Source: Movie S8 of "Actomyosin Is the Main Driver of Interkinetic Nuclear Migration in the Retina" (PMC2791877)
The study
The authors film nuclei in the retinal neuroepithelium of living zebrafish embryos, a sheet of elongated progenitor cells spanning from an apical surface to a basal lamina. They track nuclear positions along this axis through the cell cycle and test which parts of the cytoskeleton matter, using morpholinos, dominant-negative proteins and drugs.

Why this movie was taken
It belongs to the tests of the microtubule cytoskeleton. The embryo received a translation-blocking morpholino against centrin2, a centrosomal protein that forms an interface between microtubules and the centrosome. Nuclei are labelled by H2B-RFP and shown in grey; one nucleus chosen for following is pseudocoloured red. Single-panel confocal time-lapse covering 100 min. The caption says 2 min intervals, but 21 frames and the printed clock (about 0:35 to 2:15) suggest about 5 min. The clock's zero point, the exact embryo age and the scale are not given for this movie, and the apical and basal sides are not labelled in the frames.

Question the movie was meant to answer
When centrin2 is knocked down, how does the followed nucleus behave over time, in position, speed and shape?

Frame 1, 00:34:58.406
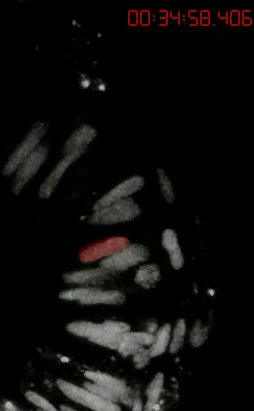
The retinal neuroepithelium is a pseudostratified sheet: every progenitor spans from the apical surface to the basal lamina, but the nuclei sit at different depths. In these cells, nuclei shift along that axis during the cell cycle (interkinetic nuclear migration), and division takes place at the apical surface, where the centrosome normally resides. Actomyosin contraction and motors on microtubules are both candidate forces. Knocking down centrin2 should weaken the link between microtubules and centrosome, so the followed nucleus tests how far its position, speed and shape depend on that link.

H2B-RFP marks chromatin only, so cell outlines, centrosomes and microtubules must be inferred. Most nuclei are smooth, elongated rods, consistent with interphase nuclei squeezed into narrow cells, and their long axes fan out as expected for a curved epithelium. The apical side is probably the convex, outer one: a rounded nucleus with clumped chromatin lies toward it, perhaps entering mitosis. Narrow nuclei beyond it, turned across the fan, may belong to a neighbouring layer.

The followed nucleus is a smooth rod, roughly two to three times longer than wide, aligned with its neighbours and apparently on the basal side of the nuclear band. It shows no condensation. One frame cannot reveal its speed or whether the knockdown has altered it.

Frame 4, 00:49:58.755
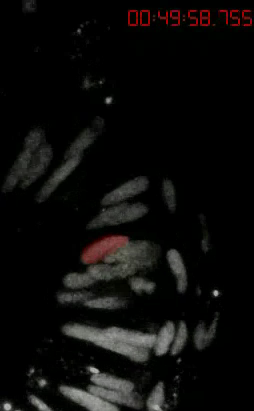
The followed nucleus is in a quiet phase: over 15 min it keeps its depth, its orientation and its smooth interphase chromatin, with only a slight shortening and tapering at its apical-side end. It makes no sustained apical run. That alone does not implicate centrin2 loss, since in this retina interphase nuclei outside the pre-mitotic phase are known to drift slowly without a steady direction.

Nearby cells are more active. The clumped, rounded nucleus contracts into a small, lobed bar without changing depth, which supports the mitosis suggested earlier. Its chromosomes are probably gathering into a metaphase plate, although no separation is visible and a dying cell remains possible. The nucleus beside the followed one broadens, dims and extends apically, perhaps rounding up or overlapping another nucleus. Farther along the sheet, one apparent rod resolves into two nuclei slipping past each other, and an irregular apical cluster smooths into tapered rods. The knockdown therefore has not frozen nuclear shape or movement.

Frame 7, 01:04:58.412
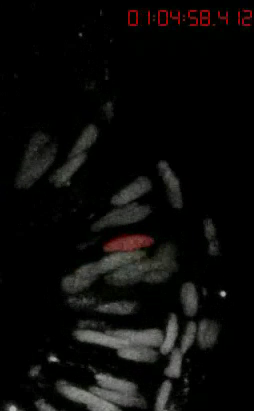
The followed nucleus has left its quiet phase and stepped toward the presumed apical side. It gains about a third of its own length on its neighbours, which share only a small drift. Its apical end leads and stretches it slightly, its basal end catches up within about 10 min, and it then holds position for the last 5 min. It swings more nearly perpendicular to the outer margin but stays a smooth, uncondensed rod. Apical displacement therefore remains possible despite the centrin2 morpholino, if the knockdown is effective in this cell. The step could be a brief drift, perhaps a push from crowded neighbours, or the start of a pre-mitotic apical run; the pause leaves both open.

The broad, dim mass beside it now resolves into several overlapping elongated nuclei, so overlap fits better than the rounding suggested earlier. The compact lobed bar is no longer recognizable and no chromosome separation was resolved. It may have decondensed after division or left the focal plane, so the metaphase reading remains unconfirmed.

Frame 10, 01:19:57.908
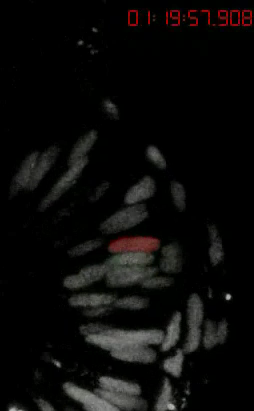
The followed nucleus extends the pause that began after its apical step. Over these 15 min it shifts apically only about as much as nearby nuclei and the bright speck beyond the sheet, so most of this is tissue drift. It also settles more squarely across the epithelium, and its ends become blunter, but its chromatin stays smooth. The earlier step therefore did not become a sustained pre-mitotic run. Without condensation or rounding, the nucleus shows no sign of entering mitosis, and a brief displacement, perhaps passive, now fits better. Whether centrin2 loss interrupted the movement cannot be judged from one nucleus.

Neighbouring nuclei still deform. One of the fanned nuclei draws in its basal end and becomes stouter, while another, on the far side of the gap, lengthens basally. Next to the followed nucleus, a broad, dim nucleus separates from the overlapping group on its apical side; it is uncondensed, so pre-mitotic rounding is not established. An outer transverse rod gives way to two smooth, short nuclei, more probably a focal shift or overlap than division.

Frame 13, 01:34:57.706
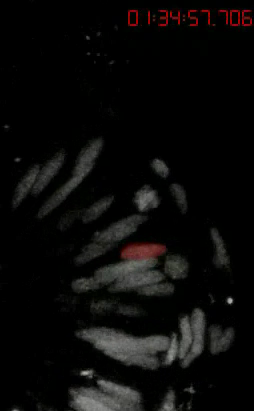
The followed nucleus makes a second apical step, smaller than the first, then pauses again. Within the first 5 min its basal end is drawn in by about a fifth of its length while its apical end advances less, so it becomes shorter and stouter; over the next 10 min it barely moves. The bright speck beyond the sheet shifts much less, so this is not just tissue drift. Rear-led shortening would fit actomyosin squeezing from the basal side, but crowding or tilt could do the same. Its chromatin stays smooth, so mitosis is not visible.

The stout fanned nucleus closer to the outer margin goes further: it rounds up, then becomes brighter and lumpy, probably condensing in prophase or prometaphase. This supports the outer side being apical and suggests that this cell can still enter mitosis there, if centrin2 is effectively depleted in it. The dim nucleus apical to the followed one also becomes round, but without clear condensation, so pre-mitotic rounding is possible but unproven.

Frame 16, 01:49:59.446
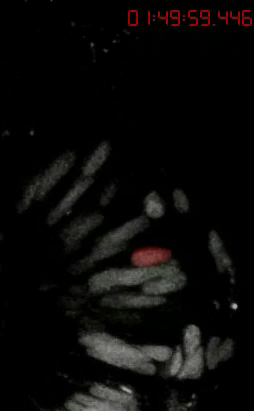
The followed nucleus changes shape more than position. Over the first 5 min both ends draw inward, it then stays short and stout, and in the last 5 min its apical end pushes out again while the basal end follows less. Much of its net apical shift is shared with the sheet, so the second step still has not become a sustained run. Its chromatin stays smooth, so there is no sign of mitosis.

A neighbouring cell, by contrast, has probably divided. The round nucleus just apical to the followed one is replaced within 5 min by two smaller bodies lying side by side, roughly parallel to the outer margin. These then lengthen and blend into the nuclei on their basal side, as daughters re-entering interphase would. This strengthens the earlier pre-mitotic reading, but without visible condensed plates, overlap remains possible.

The clumped nucleus nearer the margin instead swells, shrinks and smooths without visible separation, so my prophase reading is unconfirmed; division out of plane or a dying cell could also explain it.

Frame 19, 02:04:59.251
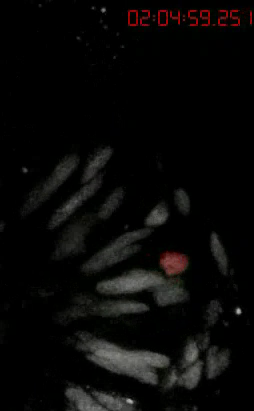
The followed nucleus has begun a sustained apical run. It advances at each 5 min interval without a pause, covering about half the length it had at the start of the run, beyond the small shift of the bright speck outside the sheet. The run is longer-lasting rather than faster: its average rate is only about two thirds of that in the first apical step. Its basal end moves more than its apical end throughout, so the rod shortens by about a quarter to a third and is nearly round by the end, with slightly coarser, notched chromatin. A pre-mitotic run with entry into prophase now fits best, although no condensed chromosomes are resolved. Persistent apical migration before mitosis therefore remains possible despite the centrin2 morpholino, if knockdown is effective in this cell. Rear-led movement fits actomyosin pushing from behind, but rounding would also draw the basal end in, and myosin is not visible.

My earlier view of brief, perhaps passive, steps now looks incomplete: they may have preceded this run.

The formerly clumped nucleus near the margin lengthens and tapers basally, as an interphase nucleus would. The presumed daughters beside the followed nucleus dim, probably leaving focus.

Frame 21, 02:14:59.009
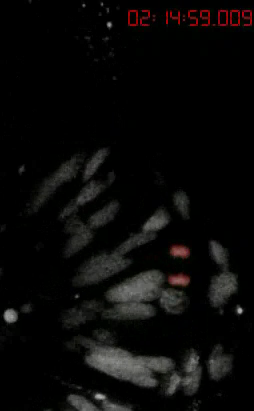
The followed cell divides, confirming that its sustained apical run was pre-mitotic. The apical advance nearly stops as its chromatin compacts within 5 min into a dense, pointed bar, probably a metaphase plate seen edge-on. In the next 5 min two short, bright, parallel bars lie about one former nuclear width apart, as expected for late anaphase or telophase. They separate along the sheet at the same depth, so the spindle lay in the epithelial plane and both chromosome sets lie apically. The division site also supports the outer side being apical.

If centrin2 is effectively depleted here, apical migration, a working bipolar spindle and chromosome segregation all survive. Centrin2-dependent microtubule–centrosome coupling is then not strictly required, leaving actomyosin a good candidate, though one cell shows neither knockdown strength nor the motor.

The neighbouring dim nucleus becomes rounder and its chromatin coarser. It occupies the place of one presumed daughter of the earlier neighbouring division. If it is that daughter, born only about 35 min ago, a new prophase is very unlikely, and its texture more probably reflects interphase chromatin or a focal change. Early prophase would require a different nucleus to have come into focus there.

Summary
Retinal progenitors span the neuroepithelium, and their nuclei shift along it during the cell cycle before dividing at the apical surface. H2B-RFP shows only chromatin, so the forces must be inferred.

At 0:35 the followed nucleus was a smooth interphase rod, apparently on the basal side of the nuclear band. It held its depth until about 0:50, stepped apically by 1:00, paused until 1:20, and took a smaller step by 1:25, then paused again. It shortened further by 1:50, with little movement beyond tissue drift.

Between 1:50 and 2:05 it made a sustained apical run, its basal end moving most, and became nearly round. Its chromatin compacted into a probable metaphase plate by 2:10, and by 2:15 two parallel chromosome sets had separated near the outer margin. This division identifies the run as pre-mitotic and makes the outer side very probably apical. Neighbouring nuclei also changed shape, and one probably divided between 1:35 and 1:50.

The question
The movie answers the descriptive question clearly for one nucleus. In position, it moved from the basal part of the band to the apical side and divided there (0:35, 2:15). In speed, it alternated steps and pauses before a sustained run. Relative to the outside speck, the first step (0:50 to 1:00) and the run (1:50 to 2:05) each gave about two fifths of its net travel. The first step was therefore the faster of the two, and the run stands out by its persistence. Without a scale, absolute speed is unknown. In shape, it stayed elongated (1:05), shortened (1:35), became stout (1:50), then nearly round (2:05).

The mechanism is only partly answered. Apical migration and division can persist after centrin2 morpholino, consistent with actomyosin force, but knockdown strength, a matched control and myosin are not shown.

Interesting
1. The basal end led the shortening before and during the run, whereas the apical end led the first step. Actomyosin may squeeze the nucleus from behind during the run, though rounding or tilt could contribute. I am moderately sure of the pattern, but not of its cause. Myosin and membrane reporters, with blebbistatin or local basal ablation, would test it.

2. The chromosome sets separated along the sheet, so the spindle lay in the epithelial plane despite the morpholino. This suggests that spindle orientation tolerates centrin2 loss. I am confident for this division only. Labelled centrosomes and spindle angles in many morphant and control cells, with knockdown checked, would test it.

3. The clumped nucleus near the margin (1:35) swelled, lost about a third of its visible area by 1:45, became smooth by 1:50 and tapered by 2:15, without visible chromosome separation. Division through the focal plane, with one daughter out of view, is the simplest reading. It might instead have left mitosis without segregating its chromosomes, possibly because of centrin2 loss. My confidence is low in either. Full-depth imaging every minute, DNA-content measurement and centrin2 rescue would distinguish these.

